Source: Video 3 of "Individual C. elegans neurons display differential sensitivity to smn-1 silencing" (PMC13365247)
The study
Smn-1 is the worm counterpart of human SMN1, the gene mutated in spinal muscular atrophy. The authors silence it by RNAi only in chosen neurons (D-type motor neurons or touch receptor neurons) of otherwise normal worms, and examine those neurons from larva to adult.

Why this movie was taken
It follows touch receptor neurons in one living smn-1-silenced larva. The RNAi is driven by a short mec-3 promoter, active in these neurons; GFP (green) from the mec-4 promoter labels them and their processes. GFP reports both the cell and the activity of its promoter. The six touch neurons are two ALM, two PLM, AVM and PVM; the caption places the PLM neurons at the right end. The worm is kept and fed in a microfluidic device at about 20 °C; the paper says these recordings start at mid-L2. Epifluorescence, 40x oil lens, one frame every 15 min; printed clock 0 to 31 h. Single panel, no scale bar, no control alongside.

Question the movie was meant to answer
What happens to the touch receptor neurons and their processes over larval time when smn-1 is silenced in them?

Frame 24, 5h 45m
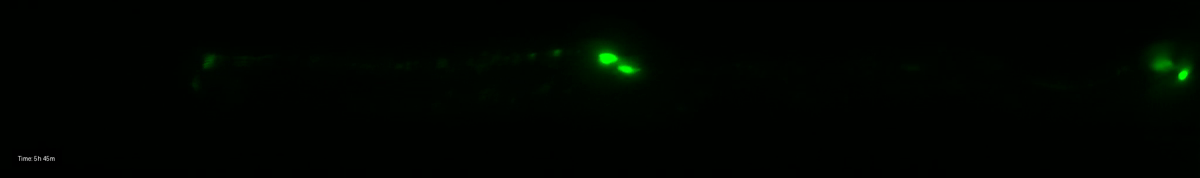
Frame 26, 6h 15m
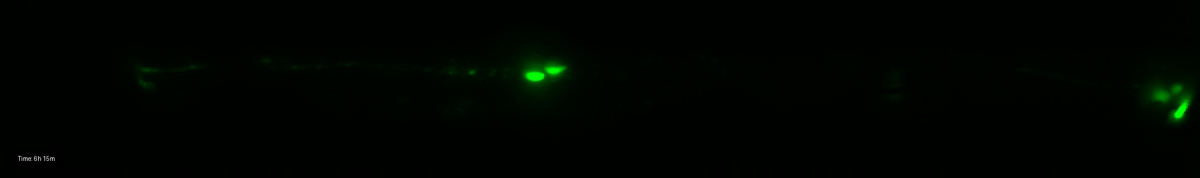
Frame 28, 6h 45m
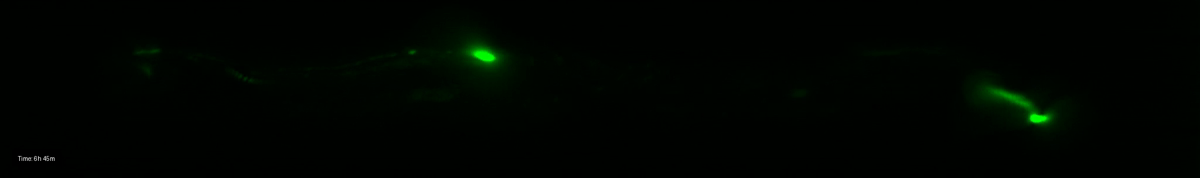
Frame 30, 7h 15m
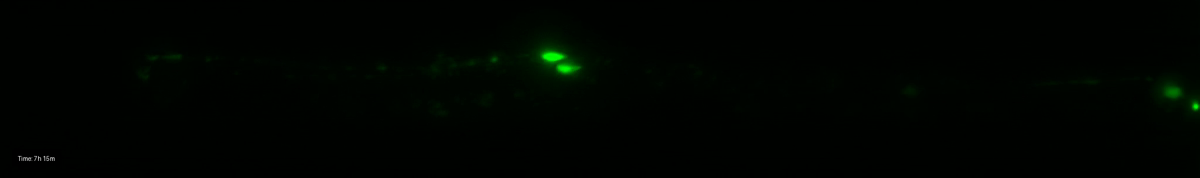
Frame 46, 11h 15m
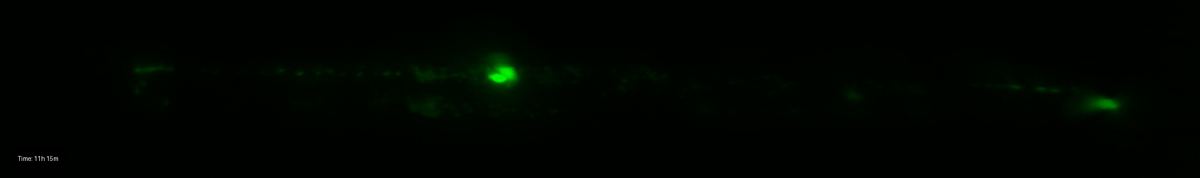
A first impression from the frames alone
One of two tail somata loses all GFP within about an hour while its sister persists. Seen: the compact tail soma is very bright at 6h 45m, small at 7h 00m to 7h 15m, a streak at 7h 45m and absent from 8h 00m to the end. The tail is within view and the other PLM stays lit. Known: GFP is usually stable, so turning off mec-4 alone should not remove it so fast. Inference: rupture or clearance of the cell. The sister PLM later loses its axon over many hours but keeps its soma, so one larva seems to show two different failure modes in a matched pair of neurons.

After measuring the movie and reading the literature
One of two tail touch neurons vanishes
In a single worm larva with smn-1 silenced in its touch neurons, one of the two tail touch neurons shrinks, dims and disappears within about an hour, after the fibre that probably belonged to it had broken up, and the paper's own video legend already reports the disappearance.

What cannot be tested comes first. There is one larva, one lost cell, one fluorescent marker, no raw z planes, no touch-neuron control movie and no death or engulfment reporter. The other two movies follow motor neurons. The cause and the mechanism are therefore untested.

The disappearance is real. Two tail somata are resolved in 24 of the 32 frames before 8h00m, the other eight having the tail at or past the edge. From 8h00m, 86 of 93 frames show one soma. The seven others add a weak spot in front of the survivor, where the bead at its axon base sits, not behind it where the lost cell lay. The compact soma measures 42-56 thousand grey levels from 4h15m to 6h45m, leaving out the frame at 3h45m, and then 16.8 at 7h00m and 13.0 at 7h15m, when it is also smaller. At 7h45m it is a motion streak of 25.8, so the dimming is not shown to be steady. At 8h00m it is gone.

Some measurements cut the other way. PVM and the axons brighten over the same hour or so, and the sister dims by about a fifth in a fixed aperture before recovering. Focus, posture or a moult may contribute. ALM core and halo change little, and the lost cell never returns, so I keep loss of the cell as the best reading at about 0.7. Rupture is not shown. The soma looks shrunken, not swollen or vacuolated as in touch neurons killed by hyperactive MEC-4, but only two frames show this.

The idea of two failure modes is not supported. A second row of puncta, probably the lost cell's own axon, is already broken at the start and last seen at 5h00m. The sister also beads and shortens its axon while keeping its soma to 31 h. One sequence at different speeds is enough, though one pair cannot prove it.

The finding belongs to the paper. The Video 3 legend says that one PLM disappears from about 8 h, and the text uses it to say that process loss precedes soma loss. Figure 2C scores PLMs singly, with 0.66 visible by late L4/young adult. Figure 3K shows a PLM that shortens its process but keeps its soma, so the soma loss itself is documented by the video. The nearest independent paper describes beading, truncation and then soma loss in mec-4d AVM neurons. Only the shrinkage and roughly one-hour timing of a single cell remain as new detail, and I score it low.

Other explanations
1) Overlap with the sister or hidden at another depth, about 0.05. Against: no second soma in 93 frames and many postures; lower tail light. Raw planes not available. 2) Stack, focus or posture change near 8h contributing to loss, about 0.08. For: PVM 12.6 to 26.1 from frame 26 to 33, ALM-axon region p95 about 10 to 16 at frame 33, sister aperture down about a fifth. Against: ALM core 119 to 106 and halo 12.1 to 10.8, sister recovers, target never returns. A moult could explain the brightening; untested. 3) mec-4 promoter shut-off with GFP turnover only, about 0.07. The paper itself says reporter loss can reflect altered state. Against: speed (established knowledge of GFP stability) and smaller soma. 4) Rupture or expulsion rather than clearance, about 0.10: not separable with one marker and 15-min steps.

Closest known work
PMC13365247 (source, opened): nearest of all; same event, same movie, same order of process before soma; lacks the measured time course. PMC3531479 (opened, passages): nearest independent result; mec-4d AVM axons become beaded, then truncated from the distal end, while somata become vacuolated and later disappear. Same order of visible steps in a touch neuron; differs in trigger, cell and the vacuolated stage, which I do not see. PMC4464654 (opened, passages): mec-4(dm) touch neurons including PLMs swell and are engulfed by hypodermis; here shrinkage, other trigger. PMC7092960 (opened, passages): mec-4d axons scored longitudinally every 24 h; coarser. PMC8327290 (opened, passages): imaging device only. Gallotta et al 2016: not found in the searches, known only through the source. LEFT AS NEW: a shrink-then-vanish time course for one PLM.

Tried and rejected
Reappearance of the soma: 7 of 93 later frames have a weak second peak, judged to be the sister's axon-base bead by position and brightness. Global dimming: ALM stays lit. Tail out of frame: true for frames 11, 13, 17, 23, 25 and 31 (no peak), not for frames 32-125. Spot between the somata in frame 26 as a budding fragment: probably a movement ghost, as PVM is multiplied too. Two failure modes: not supported. Sister unchanged: rejected in strict form, since it dims by about a fifth and then recovers.

